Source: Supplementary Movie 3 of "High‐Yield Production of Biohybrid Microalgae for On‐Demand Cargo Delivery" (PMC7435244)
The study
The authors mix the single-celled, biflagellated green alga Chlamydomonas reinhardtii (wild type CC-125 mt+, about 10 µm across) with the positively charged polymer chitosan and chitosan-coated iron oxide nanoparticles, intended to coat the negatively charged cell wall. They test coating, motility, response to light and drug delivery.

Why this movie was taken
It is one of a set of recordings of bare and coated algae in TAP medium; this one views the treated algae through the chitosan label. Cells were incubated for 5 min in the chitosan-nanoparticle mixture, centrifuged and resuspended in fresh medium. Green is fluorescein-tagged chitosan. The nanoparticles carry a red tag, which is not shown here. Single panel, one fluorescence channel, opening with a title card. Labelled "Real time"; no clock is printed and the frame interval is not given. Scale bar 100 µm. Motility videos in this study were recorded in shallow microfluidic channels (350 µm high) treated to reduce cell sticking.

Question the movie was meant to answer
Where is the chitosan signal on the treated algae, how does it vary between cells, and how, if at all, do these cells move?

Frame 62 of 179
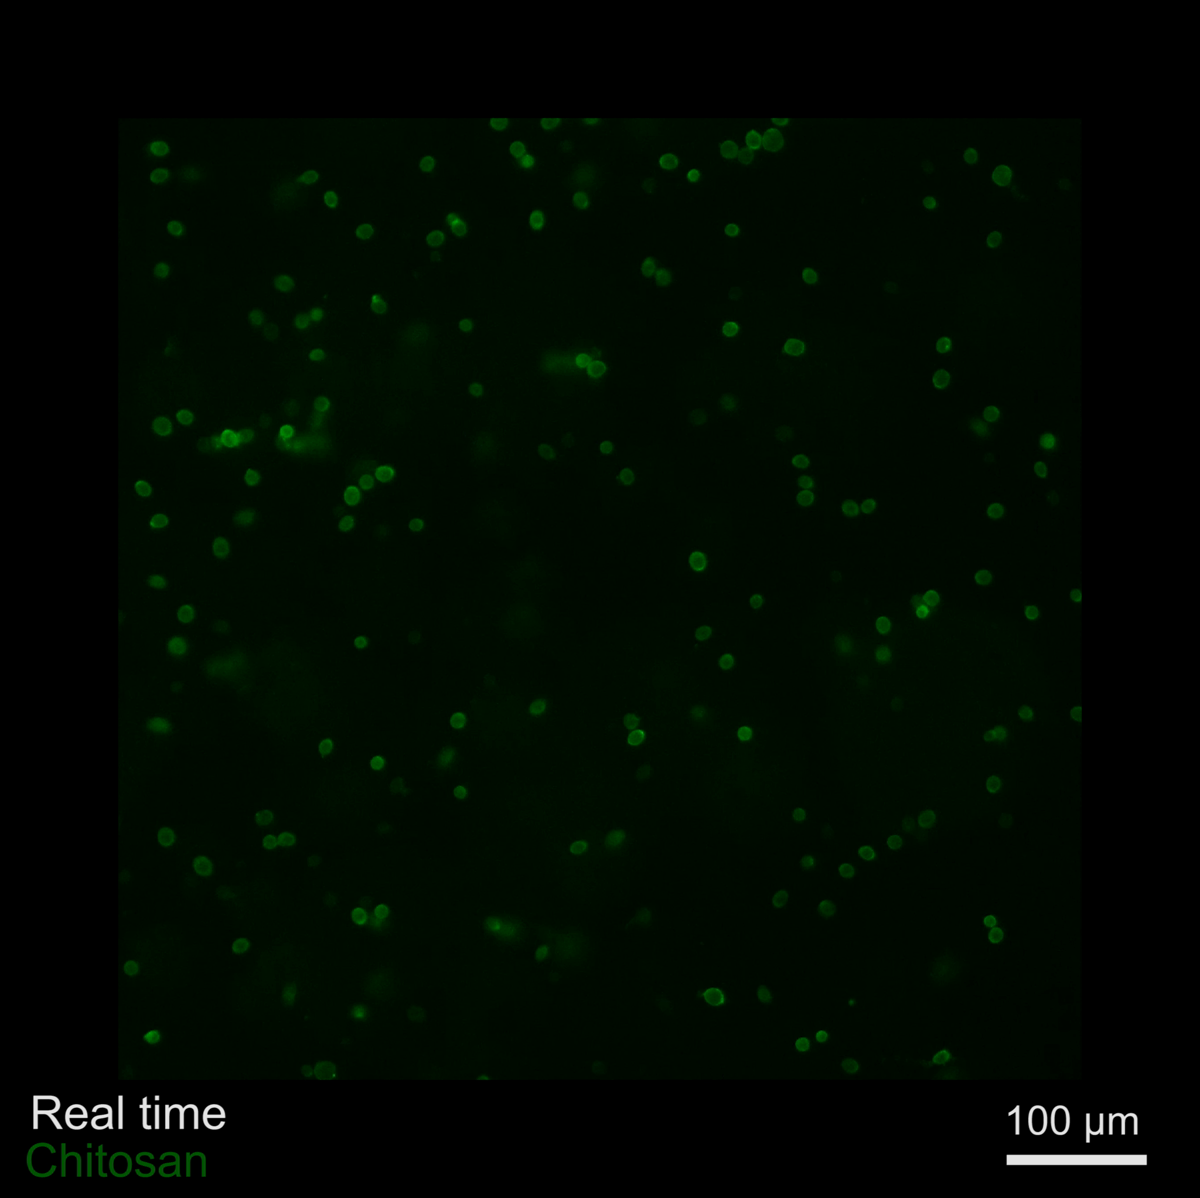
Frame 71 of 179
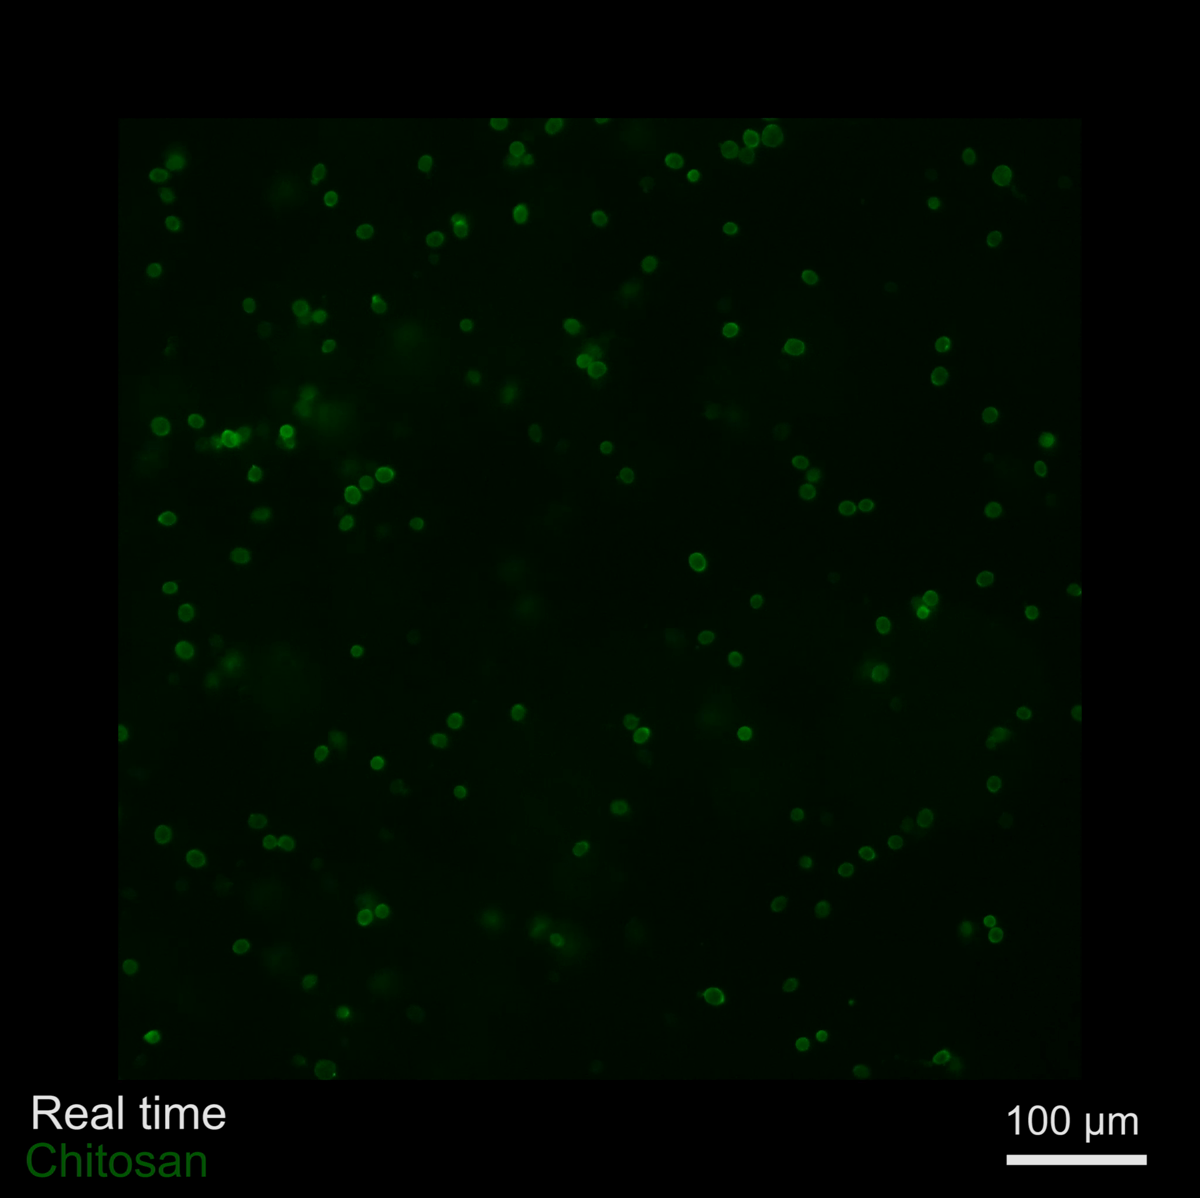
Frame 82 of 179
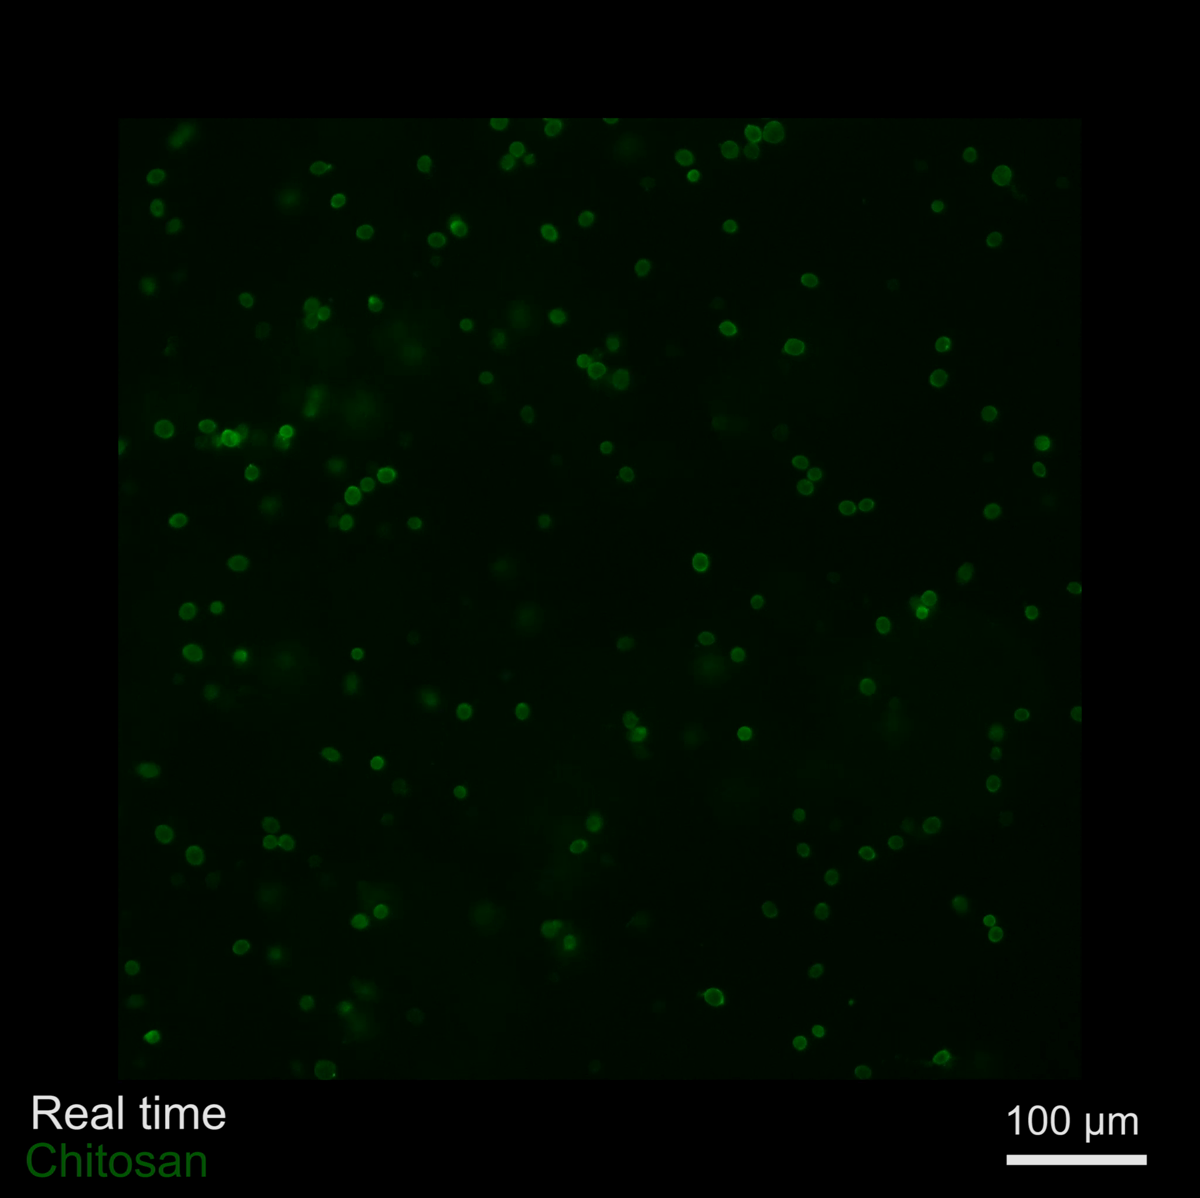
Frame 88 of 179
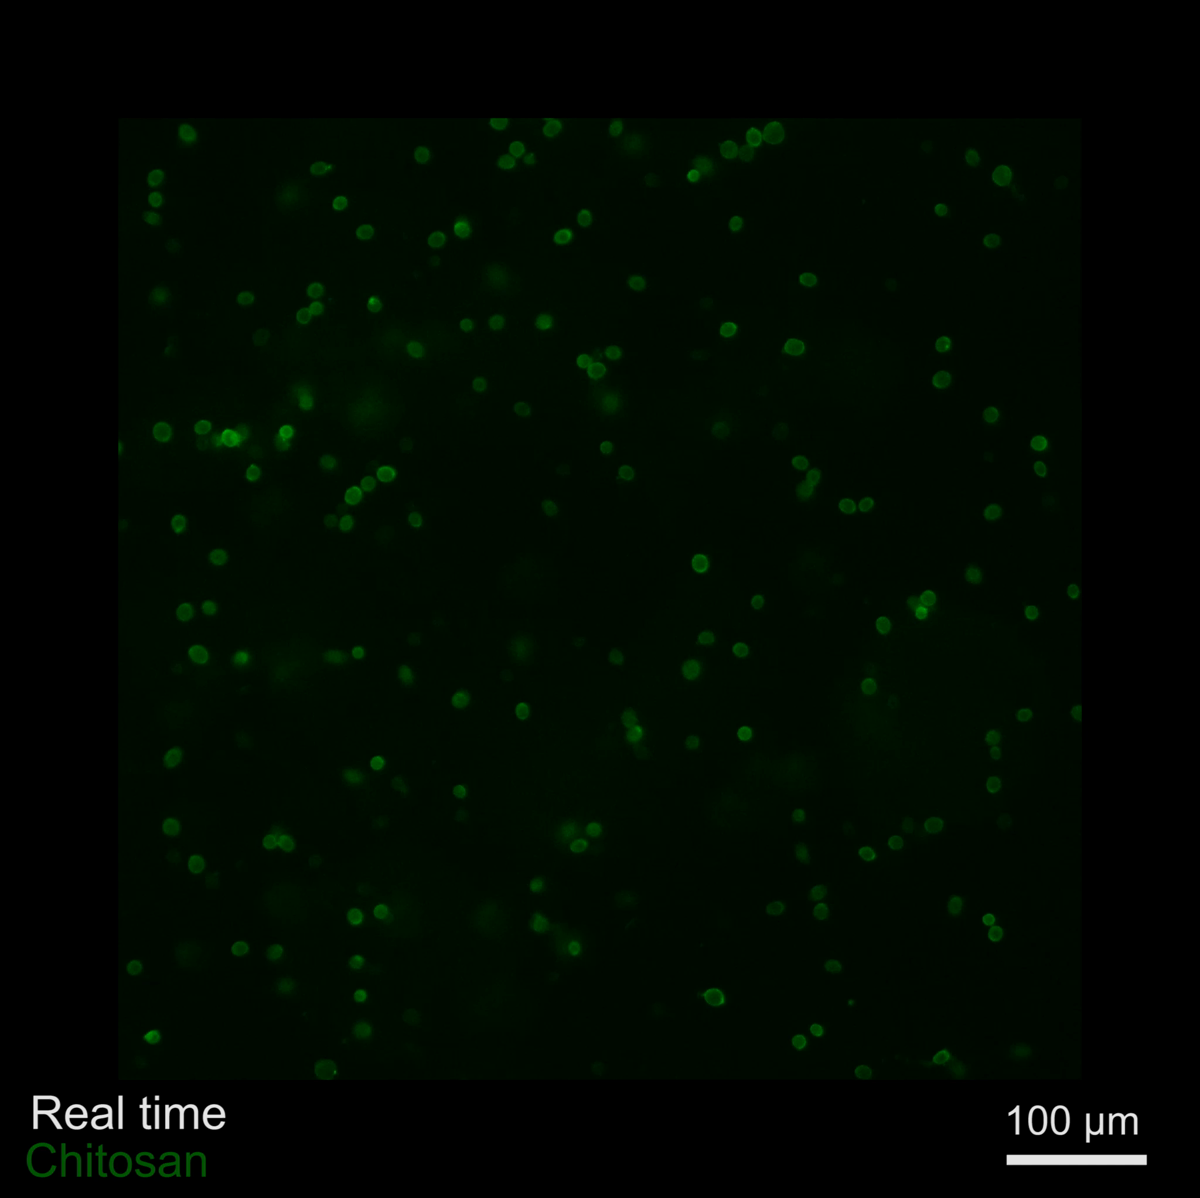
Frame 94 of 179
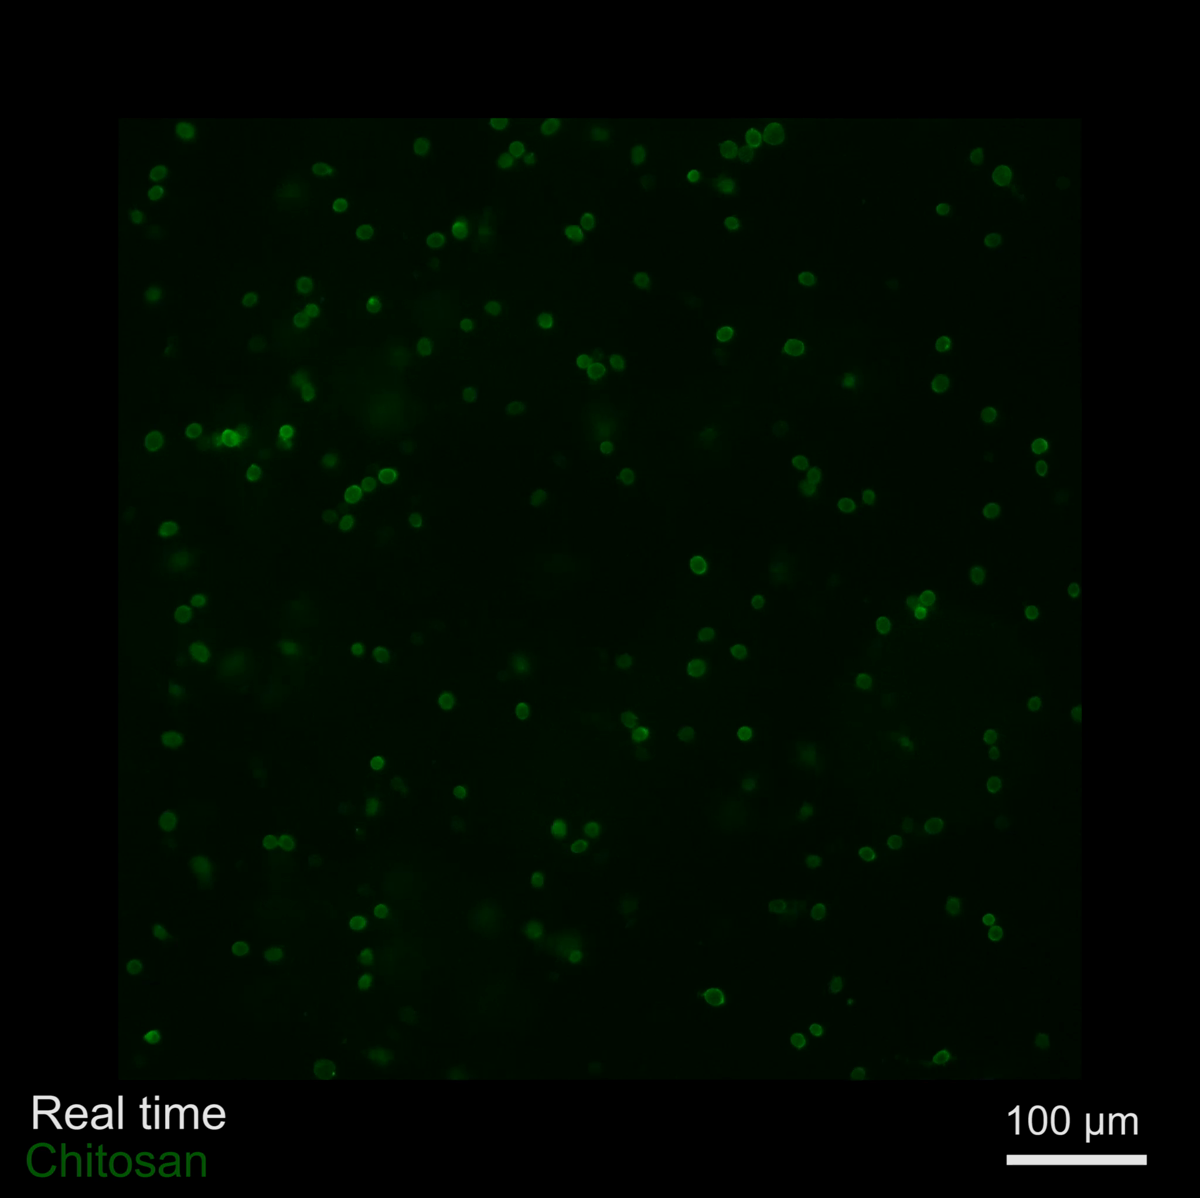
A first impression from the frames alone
A swimmer comes into focus, stops by about frame 87 and holds its place to the end. Seen: the smear beside the stationary pair at frame 62 appears to become a compact rimmed cell by frame 71. That cell moves away through frames 77 and 82, halts by about frame 87, and then stays within a few µm for about 90 frames while its outline slowly changes angle. The notes describe the emergence but not the stop. It links the two groups: at least some fixed coated cells were recently swimming, so they are not simply dead or deflagellated from handling. It stops without touching another cell, so cell-to-cell chitosan bridging is not needed. Inference: it may have landed on a surface by its flagella, or its positively charged coat may have stuck to the channel wall.

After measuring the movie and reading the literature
A coated swimming alga stops and mostly stays
One chitosan-labelled alga swims into focus, slows and then stays within a few micrometres to the end of the clip; four other cells clearly do likewise and three different still cells swim off, but no single cell was seen both to stop for good and to leave.

The first reader was right about the event. A blurred cell beside a stationary pair sharpens at frames 67-68, swims up and to the left for about 32 um net, slows, and stops at frame 88-89. A continuous track follows it to frame 179. It stays within about 5 by 6.5 um, in steady focus, with no other detected cell nearer than 31 um. Drift and frozen frames do not explain it. Only the link from the frame 62 smear to the frame 67 cell rests on the eye.

"Holds its place" needs a qualification. The cell settles for about ten frames and around frames 136-141 shifts nearly 5 um before holding again. It looks loosely held or resting. Compression hides finer jitter.

The decisive tests of cause cannot be run: there is no z-stack, flagella are invisible, and light history is unknown. Surface contact is therefore inferred.

It is not alone. I viewed all eight screened stops: five are clear, the focal cell included, one is partial and two are too dim to call. Of eight screened starts, three are clear, one is plausible, two are tracking swaps and two are too dim. The five stoppers were not seen to leave, and the three starters were already present when recording began. Stopping and starting are shown in different cells, not as a cycle in one. Against a broad claim, 38 of 128 long tracks never left a 5 px radius; those cells may be dead, stuck or resting. The reader's inference that some fixed coated cells were recently swimming holds for these five.

Gluing by the coat is not required, since two or three bare cells in Movie 1 also slow and hold, but it is not excluded. Still cells are sharper than movers, which fits a shared plane, though motion blur contributes and the focal cell is not a decisive match. Coated brightfield Movie 2 has a far lower still fraction (about 0.1 against 0.36-0.40 here); I cannot separate plane, light and tracking errors. Blue-light adhesion is known, but the still fraction rises only slightly and only in the last quarter.

The paper reports slower coated cells and particles on flagella and does not discuss stopping. One coated trajectory in Fig. 2D ends in a tight knot; S2, S4, S6 and Fig. 3 show no stops. Run-to-stop switching is described for uncoated Chlamydomonas (PMC9683786). The finding is real but ordinary: a labelled example of familiar behaviour.

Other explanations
1. Chitosan coat glues the cell to the wall (about 15%). For: cationic polymer, particles on flagella in SEM; the focal cell never leaves in view. Against: it shifts 4.7 um after stopping, and bare cells also stop. Could contribute; rates cannot be compared.
2. Stop without surface contact, by a beating pause (about 15%). For: stop states below 5 um/s are described (PMC9683786). Against: steady focus for about 3 s at the assumed frame rate; a cell resting on the floor unattached would look the same.
3. Blue fluorescein excitation switches on flagellar adhesion (a cause inside the best explanation, about 15%). For: light-switched adhesion is known; the still fraction is lower in brightfield Movie 2, which differs in many ways. Against: still fraction by quarter is 0.36, 0.36, 0.37, 0.40, and stops occur in brightfield Movie 1 and red-channel Movie 4. The small last-quarter rise is not tested. Weak test: light history unknown.
4. Bridging to another cell (below 5%): nearest detected cell over 31 um away. An undetected dim object is not excluded.
5. Artefact of identity swap, axial motion, drift or freeze frames (below 3% for the stop; the frame 62-67 link is less certain).

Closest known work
Nearest: PMC9683786 (opened by passages): single C. reinhardtii switch among run, stop (<5 um/s) and tumble; lost motility in prolonged white light attributed to adhesion. Same: run-to-stop in this species. Left as new: only that a chitosan-labelled cell does it.
PMC7759384 (opened by passages): flagellar adhesion at nanonewton scale, stronger in blue than red light, weakened by positive surface charge in work it cites. Mechanism only, uncoated cells.
PMC3679542 (opened by passages): flagella-adhered cells glide, about 1.5 um/s for uniflagellate cells; the quick 4.7 um shift here is not shown to be gliding.
PMC12021028 (opened by passages): FMG1 regulates adhesion; mutants adhere more.
PMC7435244: source paper. Searches for chitosan-coated algae stopping at walls returned no report.

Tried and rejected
First automated count (30 stops, 19 starts): edge artefacts, repeat calls, and wobble of the focal cell. Second screen (8 and 8): kept only 5 and 3 after viewing all. Brightfield event lists: mostly handovers to specks or resident cells; bare/coated rates abandoned. Focal cell wobbles more than resident still cells (top 2%): rejected, as the comparison set was cut at 3 px and the focal cell is at 2.93. Blue-light accumulation: still fraction barely changes. Pivot about a flagellar tip: outline too round.

